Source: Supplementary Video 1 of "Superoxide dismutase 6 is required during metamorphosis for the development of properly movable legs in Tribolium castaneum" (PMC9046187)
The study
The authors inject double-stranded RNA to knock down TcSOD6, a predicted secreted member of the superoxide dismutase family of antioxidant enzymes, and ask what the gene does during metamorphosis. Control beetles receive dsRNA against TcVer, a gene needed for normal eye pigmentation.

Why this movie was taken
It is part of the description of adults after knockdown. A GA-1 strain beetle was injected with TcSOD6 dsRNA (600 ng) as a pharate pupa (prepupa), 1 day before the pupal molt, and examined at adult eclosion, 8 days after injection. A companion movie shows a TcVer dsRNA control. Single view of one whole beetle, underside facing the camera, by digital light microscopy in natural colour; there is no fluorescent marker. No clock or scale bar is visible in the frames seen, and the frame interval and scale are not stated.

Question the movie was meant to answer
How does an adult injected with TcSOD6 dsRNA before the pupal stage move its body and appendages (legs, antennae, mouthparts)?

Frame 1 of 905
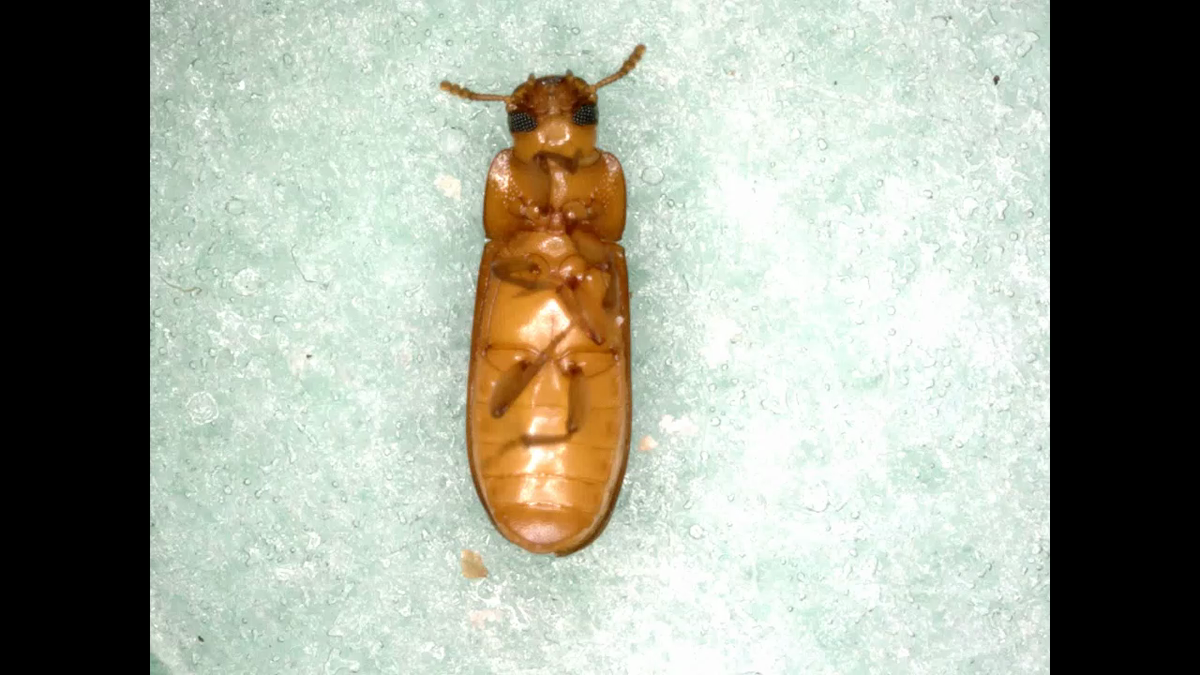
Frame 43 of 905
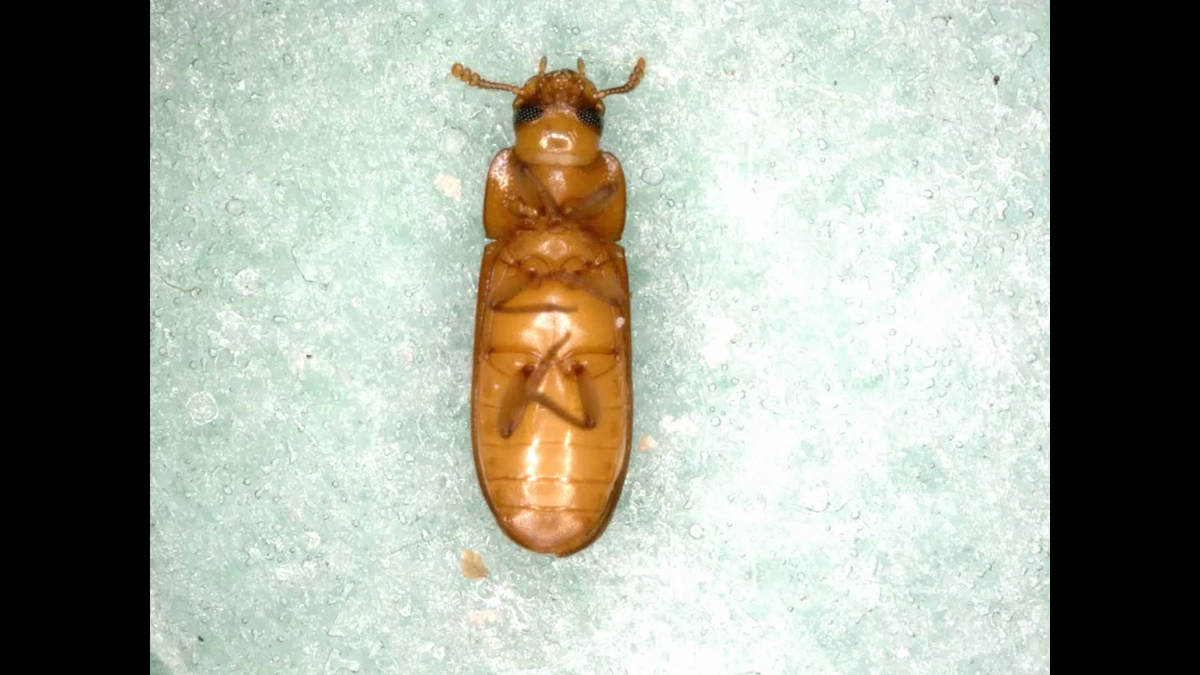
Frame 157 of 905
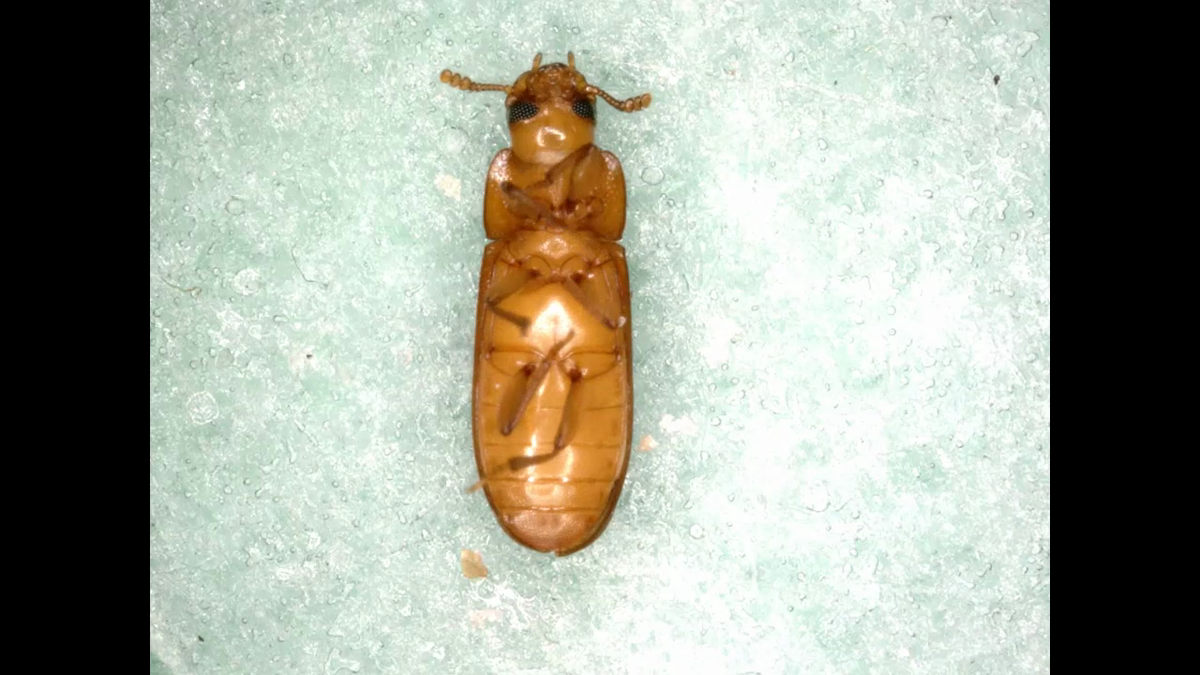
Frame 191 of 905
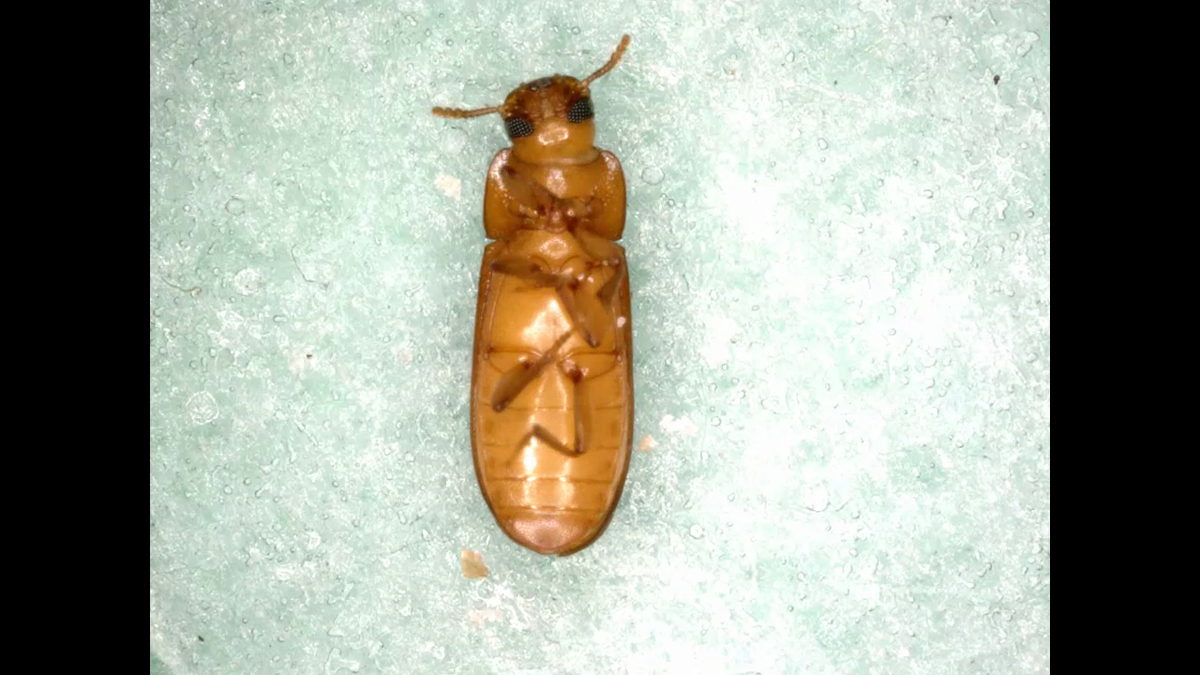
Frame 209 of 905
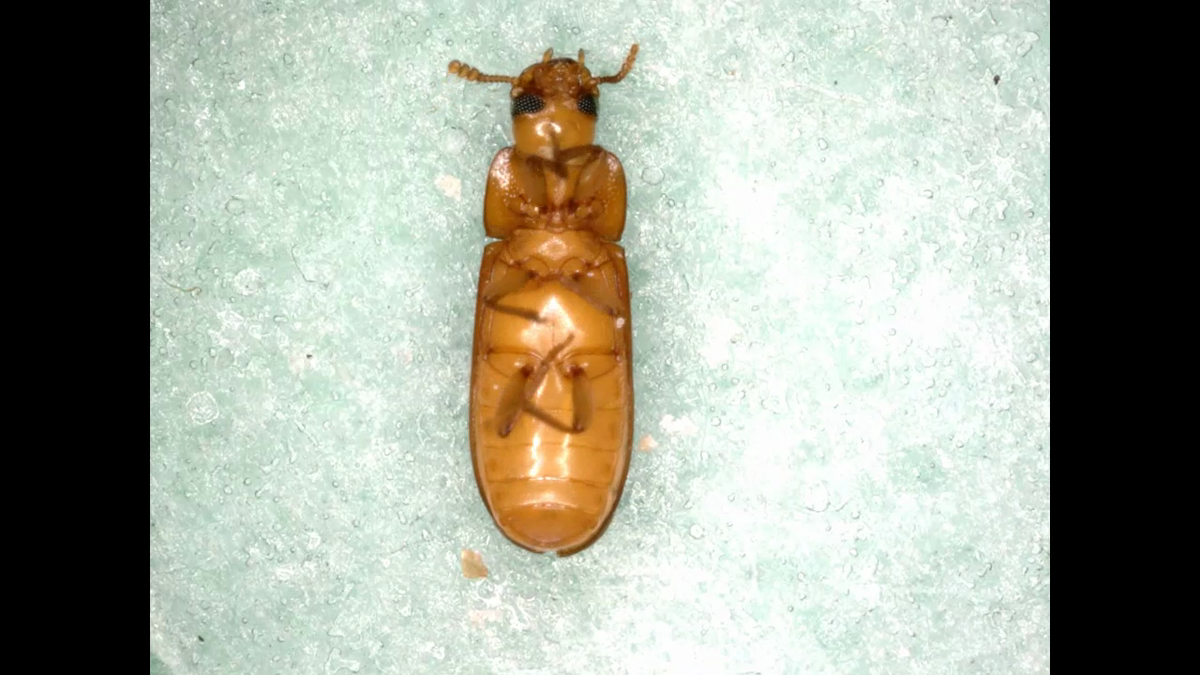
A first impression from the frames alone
Legs open inward over the belly, so abduction may be limited more than knee extension. Seen: the left hind knee opens widely (129, 231, 463, 669, 807), yet the foot travels toward the opposite side and never out beside its own flank. The right middle tibia is also often laid across the thorax (43, 849), although that foot does reach outside the body at 438-489. The notes report that the TcVer beetle holds its femora out sideways. Inference: a leg that can extend its knee but keeps reaching medially points to hip or trochanter abduction, femoral rotation or adductor bias, a more specific deficit than weak knee extensors.

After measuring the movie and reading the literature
Knockdown beetle's hind thighs stay folded back
In the one filmed SOD6-knockdown beetle the hind thighs stayed drawn back over the belly and were not seen to swing out past the body edge, so the shins opened inward, as a control beetle's shins also do when its thighs are in that position.

Passive joint range, 3D tracking and more knockdown beetles could not be tested here, so whether the legs cannot or merely do not swing out is open.

The filmed TcSOD6 beetle lies on its back with both hind thighs drawn back along the belly. The first reader's picture holds: the left hind knee opens repeatedly, but its shin crosses toward the other side, and its foot was not seen beside its own flank. The TcVer prepupal beetle throws its hind thighs straight out and even forward.

Hand readings on 24 frames per movie put the knockdown femora at 55 degrees or less from straight back in 48 of 48 readings; TcVer femora exceeded 60 in 27 of 48 and reached 125. Leg-coloured pixels lay outside the flank beside the hind legs in 2 and 3 of 227 knockdown frames, against 62-65% of TcVer frames. The single adult-injected SOD6 and TcVer beetles also put hind legs outside. A cruder mask gave 17% on one side, which neither the colour mask nor viewing supported.

The inward shin mostly needs no special cause. When the TcVer thigh is drawn back, its shin also points inward in 16 of 16 readings, and it turns outward as the thigh swings out (rho -0.79). One result speaks against geometry alone: at 45-75 degrees the TcVer shin was medial in only 4 of 15 readings, while the only knockdown reading there, frame 353, was medial with the knee shut. An adductor or rotation fault is thus weakened, not excluded.

The proposed contrast with knee extension fits one leg at most. The right hind knee stayed nearly shut in 24 of 24 readings while its thigh moved through 54 degrees. The left knee opened mainly with the thigh drawn in (rho -0.74), a relation absent from both TcVer legs (rho -0.12 and +0.60). Knee and thigh are both affected, unequally.

The paper already reports slow, rigid, uncoordinated T2/T3 legs in 12 of 12 knockdown beetles, failure to right, normal femur-tibia tendons and altered coxal nerve tissue (Figs 5, 7, 8). It scores legs as abnormal or not. Supplementary Figs 5 and 6 were read only as captions. What remains new is a joint-level description in one animal, a modest refinement; limited searches found no paper giving it.

Limits: one knockdown animal, one camera, unblinded readings, non-independent frames, paler cuticle and foreshortening. Nerve, muscle, joint and cuticle causes are untested.

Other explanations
1. Separate adductor bias or femoral rotation. For: tibia always medial, including frame 353 at 55 deg where TcVer is medial in only 4/15. Against: TcVer is medial in 16/16 at matched low femur angles. About 15%; not excluded.
2. General weakness or low-effort, slow movement, both joints short of range. For: right knee shut 24/24, middle legs also rarely outside, paper's 'slower, more rigid'. Against: the left knee opens to 130 deg, front legs and head move. About 40% as underlying cause; overlaps with the best explanation.
3. Soft or immature cuticle. For: visibly paler than the TcVer beetle. Against: paper scores 12/12 knockdown and 0/12 TcVer as abnormal. About 10%.
4. Projection: femur lifts toward the camera and looks short (303-311). Alters angles, not the near absence of legs outside the flank. Under 5% as the whole cause.
5. Legs caught on one another: no sticking seen, not tested.

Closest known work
Nearest opened: PMC9046187 (source, opened): same beetles and T2/T3 defect. Left as new: only the joint-level description in one animal.
PMC4937408 (opened, passages): TcSOD2 knockdown adults walk slower (12.0 versus 52.3 px/s) with low ATP; no joint range in the passages read.
PMC7595701 (opened, passages): fly sod1 mutants drag the third legs, with loss of motor-neuron arbor on the tibia levator; different SOD, progressive.
PMC6469426 (opened, passages): Tribolium muscle RNAi screen; larval leg-muscle phenotypes; no adult joint posture in passages read.
PMC9114818 (not opened, abstract only): joint-specific motor control in stick insects; background.

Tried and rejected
Automatic radial femur tracking: lines fell on tibiae and belly marks; discarded. Difference-based outside mask: 17% for main image-right, not supported by the colour mask (3/227) or by eye. Adductor bias as the needed explanation: weakened by the position-matched TcVer readings (16/16 medial), but not excluded, given frame 353. 'Thigh out with knee open' as a comparison: TcVer 22/48 readings, knockdown image-right 0/24, but only one of those 24 had the femur over 45, so this says little beyond the femur result. Videos 3 and 4: occupancy only; poorly aligned frames dropped.

